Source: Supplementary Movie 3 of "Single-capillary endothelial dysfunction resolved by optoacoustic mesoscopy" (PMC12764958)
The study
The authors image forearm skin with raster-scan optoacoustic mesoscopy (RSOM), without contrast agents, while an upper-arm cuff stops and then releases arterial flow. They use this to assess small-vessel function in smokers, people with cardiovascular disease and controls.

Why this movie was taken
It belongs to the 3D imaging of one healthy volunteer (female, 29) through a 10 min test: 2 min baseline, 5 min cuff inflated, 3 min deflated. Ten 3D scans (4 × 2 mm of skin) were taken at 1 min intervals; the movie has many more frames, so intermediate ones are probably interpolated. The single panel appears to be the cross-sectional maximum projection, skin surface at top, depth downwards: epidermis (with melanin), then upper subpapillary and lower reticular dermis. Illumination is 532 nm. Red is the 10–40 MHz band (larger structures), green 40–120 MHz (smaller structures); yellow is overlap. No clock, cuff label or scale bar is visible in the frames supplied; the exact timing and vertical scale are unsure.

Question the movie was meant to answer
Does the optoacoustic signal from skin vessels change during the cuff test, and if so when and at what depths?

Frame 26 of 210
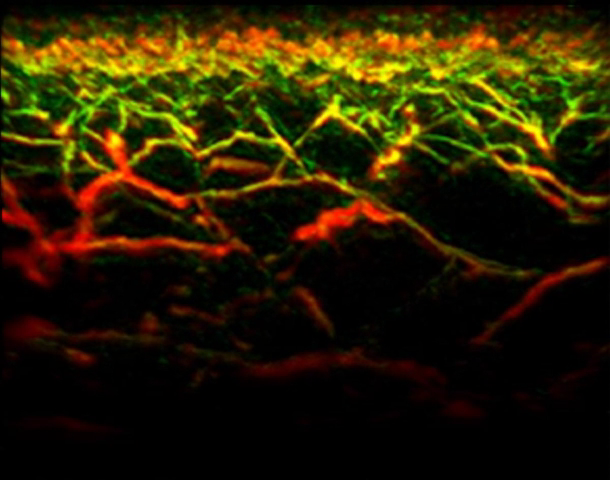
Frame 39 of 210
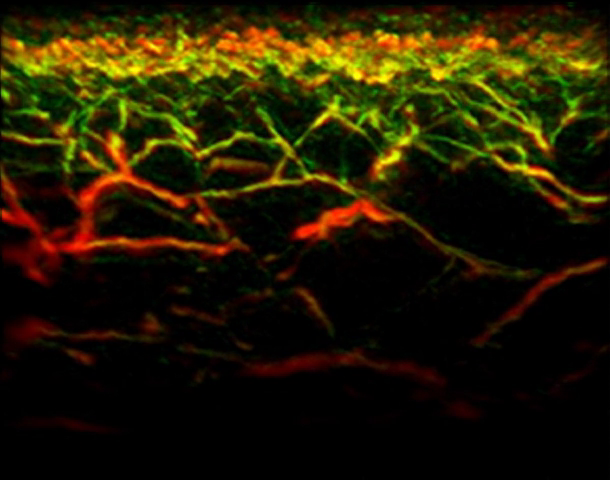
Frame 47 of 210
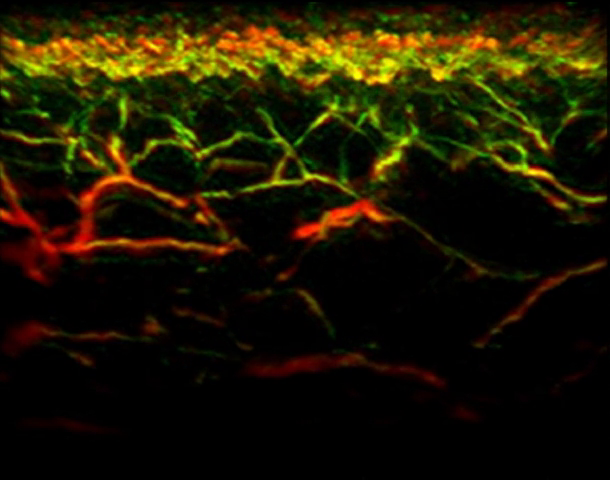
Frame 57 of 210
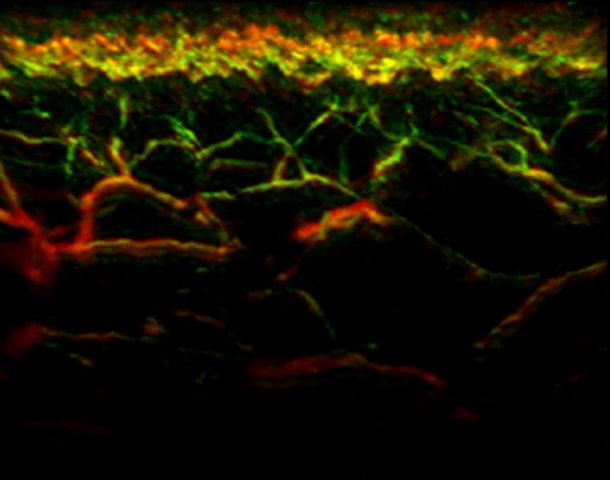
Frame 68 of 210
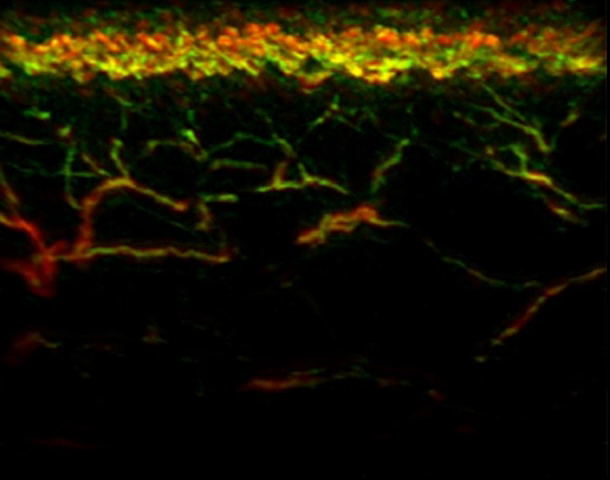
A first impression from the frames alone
An upright fine vessel becomes visible just as its neighbours lose blood. Frames: a thin upright thread, almost purely high-frequency, is absent or barely visible in the same dark gap at baseline (frames 1-34). It emerges by frame 39, is clearest around frames 46-57 (probably the first scan with the cuff closed) and is gone by frame 68. Almost everything around it dims meanwhile, and the earlier notes do not mention it. Brighter light cannot explain a gain among losses, and unmasking is weak because the gap was already dark. Inference, option one: blood is displaced through a connecting vessel between plexuses as pressures equalise. Option two: the vessel was always there but hidden. Optoacoustic detection from the skin side is known to see upright, uniformly filled vessels poorly; if the blood column breaks into segments, the new ends could make it visible. Either reading would be informative. Motion within the scan remains possible, as it rests on about one scan.

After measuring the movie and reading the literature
Faint skin vessel brightens briefly under cuff
In one of ten scans of one person's forearm skin, taken as an arm cuff closed, a hair-thin vessel-like line became about four times clearer while its neighbours faded, but a faint line at the same place in three other scans suggests it was already there, and movement and brief filling cannot be told apart.

The cause could not be tested. Raw volumes, repeat occlusions or a detector simulation would be needed, and only 1 of 10 scans, in one volunteer, shows the thread strongly.

As an arm cuff stops flow, skin vessels fade. One fine thread does the opposite. Its green contrast over ten scans is 1, 9, 39, 1, 0, 0, 0, -1, 16 and 8. Frames 39-62 are blends around a single scan. The rise is real in the pixels: raw signal increases while the epidermis does not brighten, so neither display gain nor unmasking alone explains it. It is also unusual. With sideways displacement allowed, it is the largest gain of a continuous upright bar in seven scan-to-scan steps, 21 against at most 15 elsewhere.

It is not new, however. After registration a faint line lies within 4 pixels in scans 2, 9 and 10, one at baseline and two after release; scans 1 and 8 lack it. I read this as a vessel already present that became clearer once.

It need not be upright. The side view collapses the slow-scan axis, so a vessel slanting along it looks upright. In the coronal view the best-matching band, chosen from 28, holds a fine segment running along that axis. Depth is not coded, so identity is inferred.

Movement is the leading explanation but is not proven. The strip looks smeared in scan 3, its slow-axis step is the largest of eight scan pairs, and the paper's uncorrected line scans jump near cuff changes. RSOM motion is known to disrupt vessels. Against this, the apparent sideways shift in the coronal movie is missing from the side view, the step is only 2 pixels relative to scan 1, and sharpness and epidermal position are ordinary.

Brief filling is the main rival. Veins may close before arteries and trap blood, and plexus-level redistribution at occlusion is published. Movie 5, another person, shows only specks after cuff-on. The broken-column idea fits poorly: the thread is smooth when seen and absent when other vessels are beaded.

The paper prints this scan in Fig. 2b with the thread faintly visible, but its text and legends describe new vessels only after deflation.

What stands: one existing-looking vessel brightened in one scan at cuff closure. Rendering or motion about 50%, filling about 35%. No claim extends to other vessels or people.

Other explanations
1. Real brief filling of this vessel at cuff closure (about 35%). For: raw signal rises among losses; largest upright gain of 7 steps; same place before and after; no lateral shift in the side view; the candidate segment, if scans run from low y as scan 8's dark low-y third suggests, was sampled about 10-15 s into the scan (inference). Venous closure before arterial closure can trap blood (established). Against: 1 scan, 1 vessel, 1 person; coronal link selected post hoc; no organised emergent vessel in Movie 5.
2. Pure reconstruction streak (about 10%). For: upright haze at x 385-410 in the same scan. Against: it curves, meets vessels at both ends and recurs weakly in place.
3. A broken upright blood column escaping the limited-view blind spot (about 5%). For: upright uniform vessels are expected to be poorly seen (established). Against: the thread is smooth in scan 3 and absent in scans 4-7, when other vessels look beaded. Not simulated.
4. Display gain or simple unmasking as sole cause: against, because raw signal rises without epidermal brightening.

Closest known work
Nearest for the filling reading: PMC9605317 (opened, passages). Forearm occlusion collapses the superficial plexus while the deeper one accumulates blood, 'likely due to some transfer of blood from higher structures'. Same: depth-dependent redistribution at occlusion. Differs: plexus level and millimetres deep; what is left is one fine vessel in one scan.
Nearest for the motion reading: PMC5583247 (opened, passages): RSOM micromotion along the slow axis disrupts, blurs or doubles vessels. PMC10835451 (opened, passages): displacements of 10 +/- 5 um, up to 35 +/- 5 um, within an arm scan. Same instrument family; no cuff and no vessel appearing.
PMC8259315 (opened, passages): finger vessels under a brachial cuff; signals fall, no emergent vessel in the passages read.
PMC12764958: source paper (opened). PMC5428721 and the limited-view papers of a check: abstracts only.

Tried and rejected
Withdrawn from my first version: 'scan 3 sits 33 um sideways' as evidence of skin motion (side view shows 0-1 px); 'weak threads lie several pixels off' (1-4 px after registration); the verdict 'artefact', because motion is not demonstrated.
Rejected: display gain and simple unmasking. Failed tests: emergent-patch search missed the thread, so not a null; sharpness and epidermal position showed no motion. Movie 5 specks rise around cuff-on, as any steep decline would give; not counted. No band elsewhere down the coronal column tracked the thread as well, but this was a search over 28 bands.

